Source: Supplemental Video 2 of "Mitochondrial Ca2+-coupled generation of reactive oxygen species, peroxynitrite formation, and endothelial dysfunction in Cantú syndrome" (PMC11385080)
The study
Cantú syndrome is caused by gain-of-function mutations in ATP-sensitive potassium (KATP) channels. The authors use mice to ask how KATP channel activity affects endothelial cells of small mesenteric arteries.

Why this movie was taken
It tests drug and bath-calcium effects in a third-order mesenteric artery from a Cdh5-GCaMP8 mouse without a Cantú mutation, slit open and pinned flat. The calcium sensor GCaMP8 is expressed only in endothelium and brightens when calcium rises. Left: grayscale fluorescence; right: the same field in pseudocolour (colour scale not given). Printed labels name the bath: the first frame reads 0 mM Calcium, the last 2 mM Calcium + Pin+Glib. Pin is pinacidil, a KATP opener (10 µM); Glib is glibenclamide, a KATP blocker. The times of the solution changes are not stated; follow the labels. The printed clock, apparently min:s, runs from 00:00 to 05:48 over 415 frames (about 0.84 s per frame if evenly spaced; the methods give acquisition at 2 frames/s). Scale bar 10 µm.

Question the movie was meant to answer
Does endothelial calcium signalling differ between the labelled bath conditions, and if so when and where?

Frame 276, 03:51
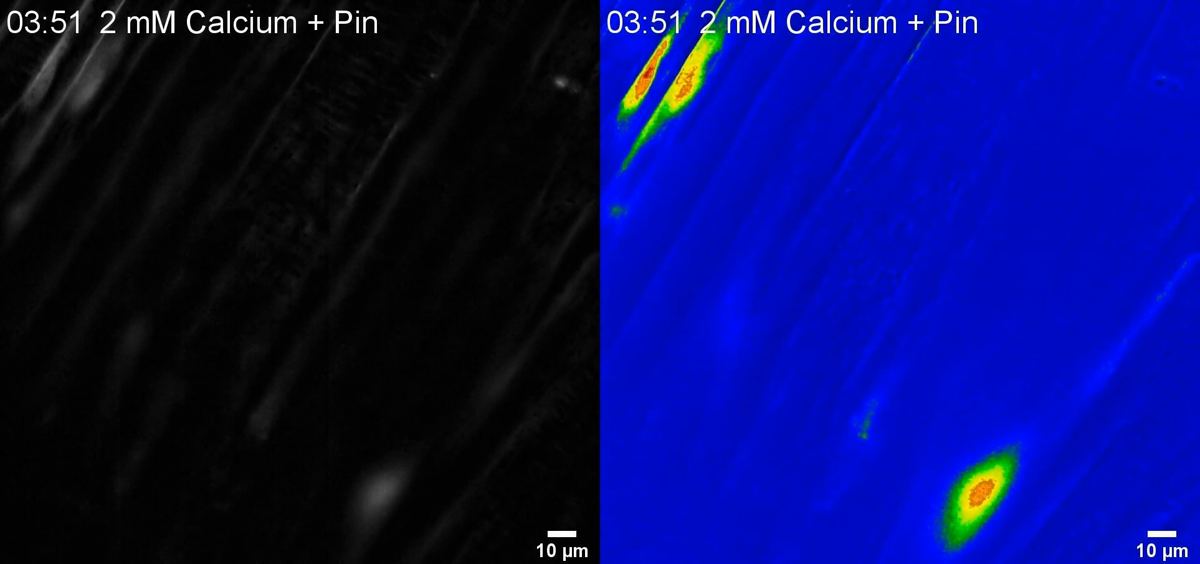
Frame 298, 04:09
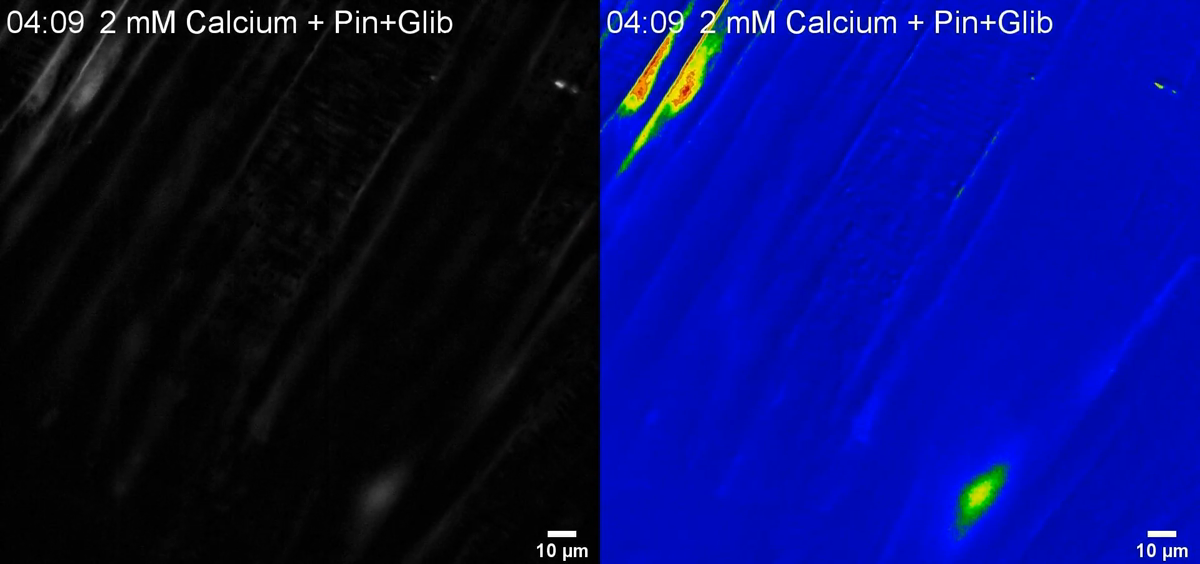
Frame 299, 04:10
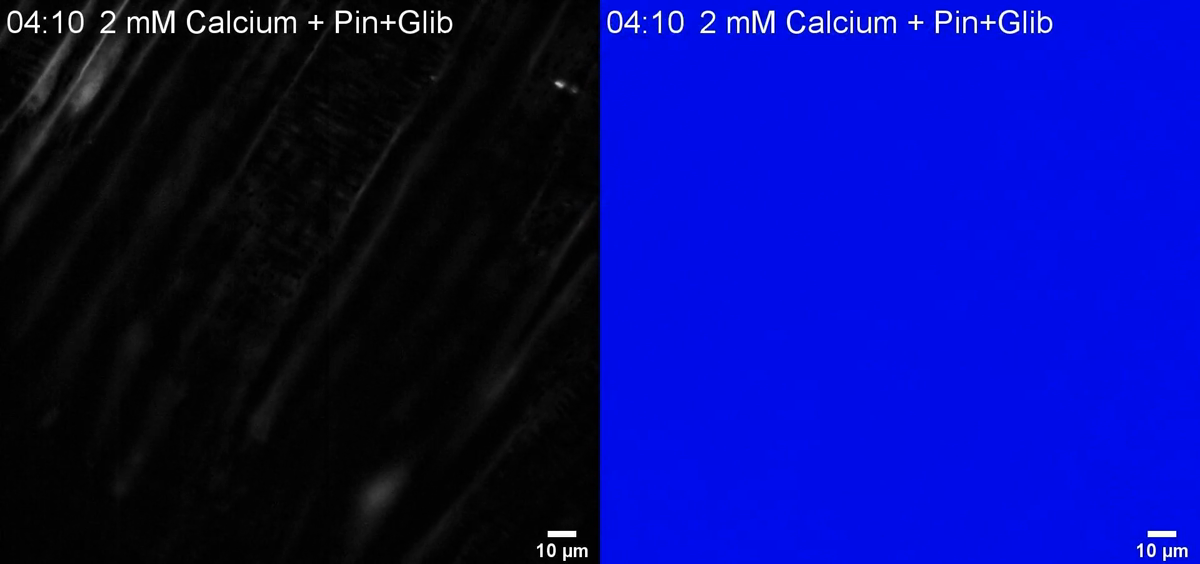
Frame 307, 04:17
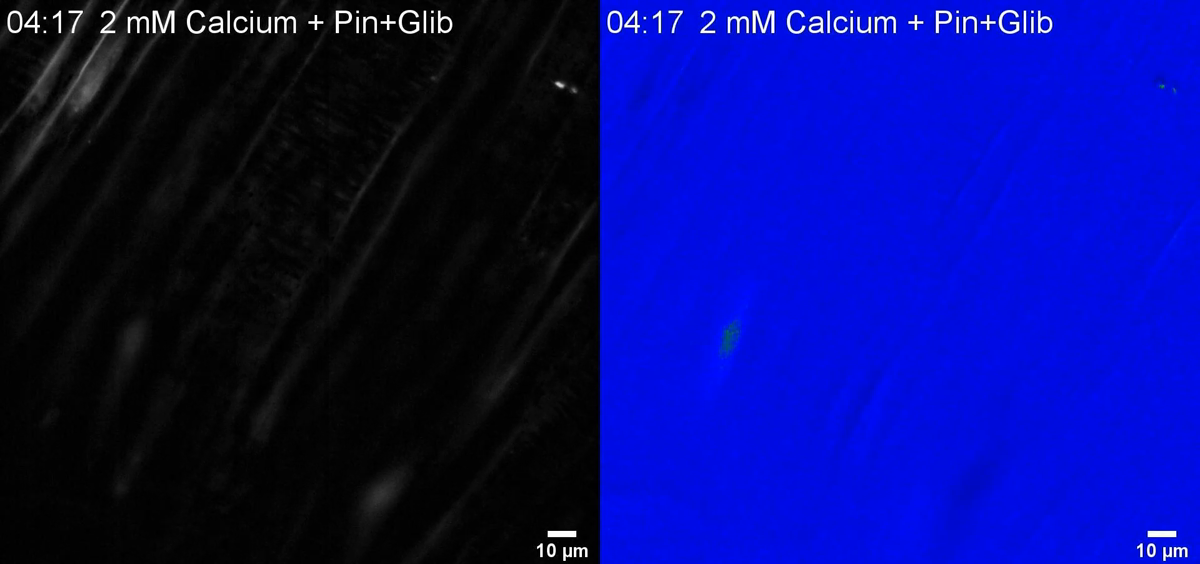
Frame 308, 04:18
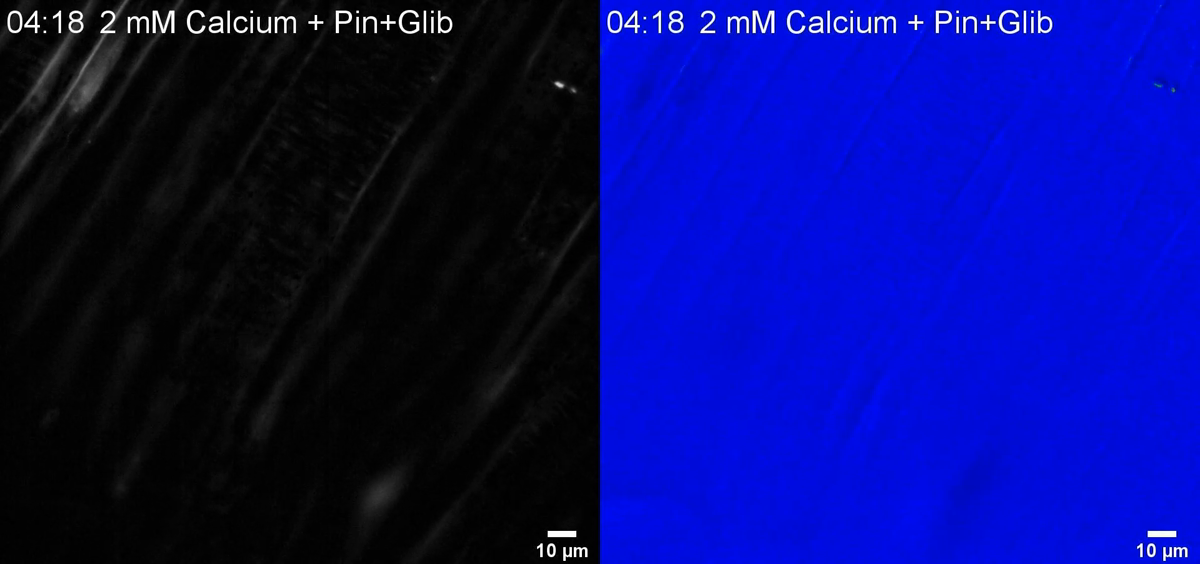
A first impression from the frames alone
A regular 23-24 s rhythm crosses the glibenclamide switch, then becomes irregular and slower about half a minute later. Frames and notes: events peak near 03:28, 03:52, 04:15, 04:38, 04:49, 05:19 and 05:47. The first three intervals are about 23-24 s and span the label change; the next are about 11, 30 and 28 s, and the 05:19 event builds slowly. Established: IP3-receptor release and ER refilling can set such a period. Inference: unchanged timing at the switch argues against immediate KATP control, but the later disruption could be delayed drug arrival, slower refilling after depolarization, or ordinary drift. The summary stresses the preserved rhythm; the later change may be the real drug effect.

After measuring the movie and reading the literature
A "broken rhythm" within ordinary spike scatter
One artery-lining cell fires seven calcium bursts, four of them after a potassium-channel blocker is labelled as added, but its average pace is the same in both halves and six intervals are too few to show that its rhythm changed.

What is missing comes first: there is no vehicle switch, no marker of drug arrival, no long wild-type recording in pinacidil alone, and only one repeatedly firing cell here. The cause of any timing change cannot be tested.

When calcium was returned to this artery in pinacidil, several endothelial cells brightened. One tapered cell fired seven times, four of them after the glibenclamide label. Those events are real: they stand far above background and their times hold in four of five boxes. Pseudocolour is rebased at frame 299, but the grey image is smooth there and a neighbour's decay runs through it. The field then sharpens and brightens, so later baselines should not be compared with earlier ones.

The claimed change in rhythm is weaker. Onset intervals are 26, 22, 23, 11, 29 and 29 s. Mean intervals are 23.6 and 23.3 s in the two halves, so slowing is not seen, though a modest one would be missed. Only one of the six intervals lies wholly in pinacidil, which is no baseline for a preserved rhythm. Scatter does rise, but 2 of 20 splits are as extreme, and a steady random train does the same in about 9% of runs. The test has only about 35% power, so this is undecided rather than disproved.

One cell in Supplemental Video 3, before glibenclamide, has overall scatter of CV 0.31 against 0.28 here. Comparable scatter therefore occurs without the blocker. Against my reading, that cell never shows three intervals as regular as the first three here, and it is a mutant cell given carbachol. The sub-threshold build-up before the 05:19 event has smaller counterparts in pinacidil.

The paper already plots this cell as ROI 6 of Supplemental Figure 8A-B without analysing intervals. Its group data show glibenclamide lowering field activity in six arteries, with some sites persisting; Figures 4 and 5 show a few events persisting under carbachol too. In this movie two other bright cells were already fading before the label and another stayed bright, so their decline cannot be credited to the drug.

Random spike intervals are known in other cell types and uncoordinated oscillations in intact endothelium. The best account is ordinary irregular spiking in this one cell; the release mechanism is inferred. A delayed drug effect on regularity remains possible but unsupported.

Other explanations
1. Delayed glibenclamide effect on regularity (about 14%). For: the 11 s interval and the stepwise 05:19 event come more than 30 s after the label; scatter rises 4.7-fold; the Video 3 cell shows no such regular run. Against: mean rate unchanged, p about 0.1, arrival unknown, one cell, post hoc break.
2. Genuinely KATP-insensitive pacing in this cell (about 5%). For: 4 full events after the switch at an unchanged mean interval. Against: one pinacidil-only interval is no baseline rhythm; arrival unknown.
3. Splice, focus or display artefact in the event times (about 3%). For: pseudocolour is rebased at frames 61, 180 and 299; the field sharpens and brightens after about frame 300. Against: a neighbour's decay crosses frame 298-299 with a +0.5 step against 0.7 residual SD, so a gap of more than a few frames is unlikely; the 11, 29 and 29 s intervals lie inside one segment. Focus change does make late baselines and amplitudes untrustworthy.

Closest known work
Nearest for this cell: PMC11385080 (source, opened) plots its event train. Nearest for the explanation: PMC2917103 (passages opened): calcium spikes in several cell types are random sequences with SD of intervals proportional to mean; same: irregular intervals need no outside cause; differs: simulations and astrocyte data, no KATP drugs.
PMC12373179 (passages opened): random, gamma-distributed IP3-induced spike intervals in HEK293 cells; differs: cell line.
PMC4836367 (passages opened): repeating, asynchronous endothelial calcium oscillations in intact rat carotid under acetylcholine; differs: agonist, artery, no interval statistics across KATP block.
PMC7139994 (passages opened): endothelial event amplitude, duration and spread in mouse carotid; no rhythm across KATP block.
Left as new: only an interval reading of one already plotted cell, which is not statistically established.

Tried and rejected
Five ROI placements: four agree, one missed an event. Duplicate, seam and frame-difference checks: no duplicates, no jump at 298-299. Automated site search in all three movies: other main-movie sites with three or more detections had long lags at bright edges, which I read as drift or focus; the frame-396 cluster in Video 3 is a field-wide rise; these CVs were not used. Video 1 cell (136,396) has three discrete spikes then a plateau, and brightness steps at frame 417 spoil its Glib switch. My earlier statement that most sites in this movie fall silent on glibenclamide is withdrawn: the bottom cell and its neighbour peaked at frames 255 and 257 and were falling before the label, and the upper-left cell stayed raised (43 before, 40-41 after). Searches 21-23, 27, 28, 32 found no paper on endothelial spike intervals across KATP block.

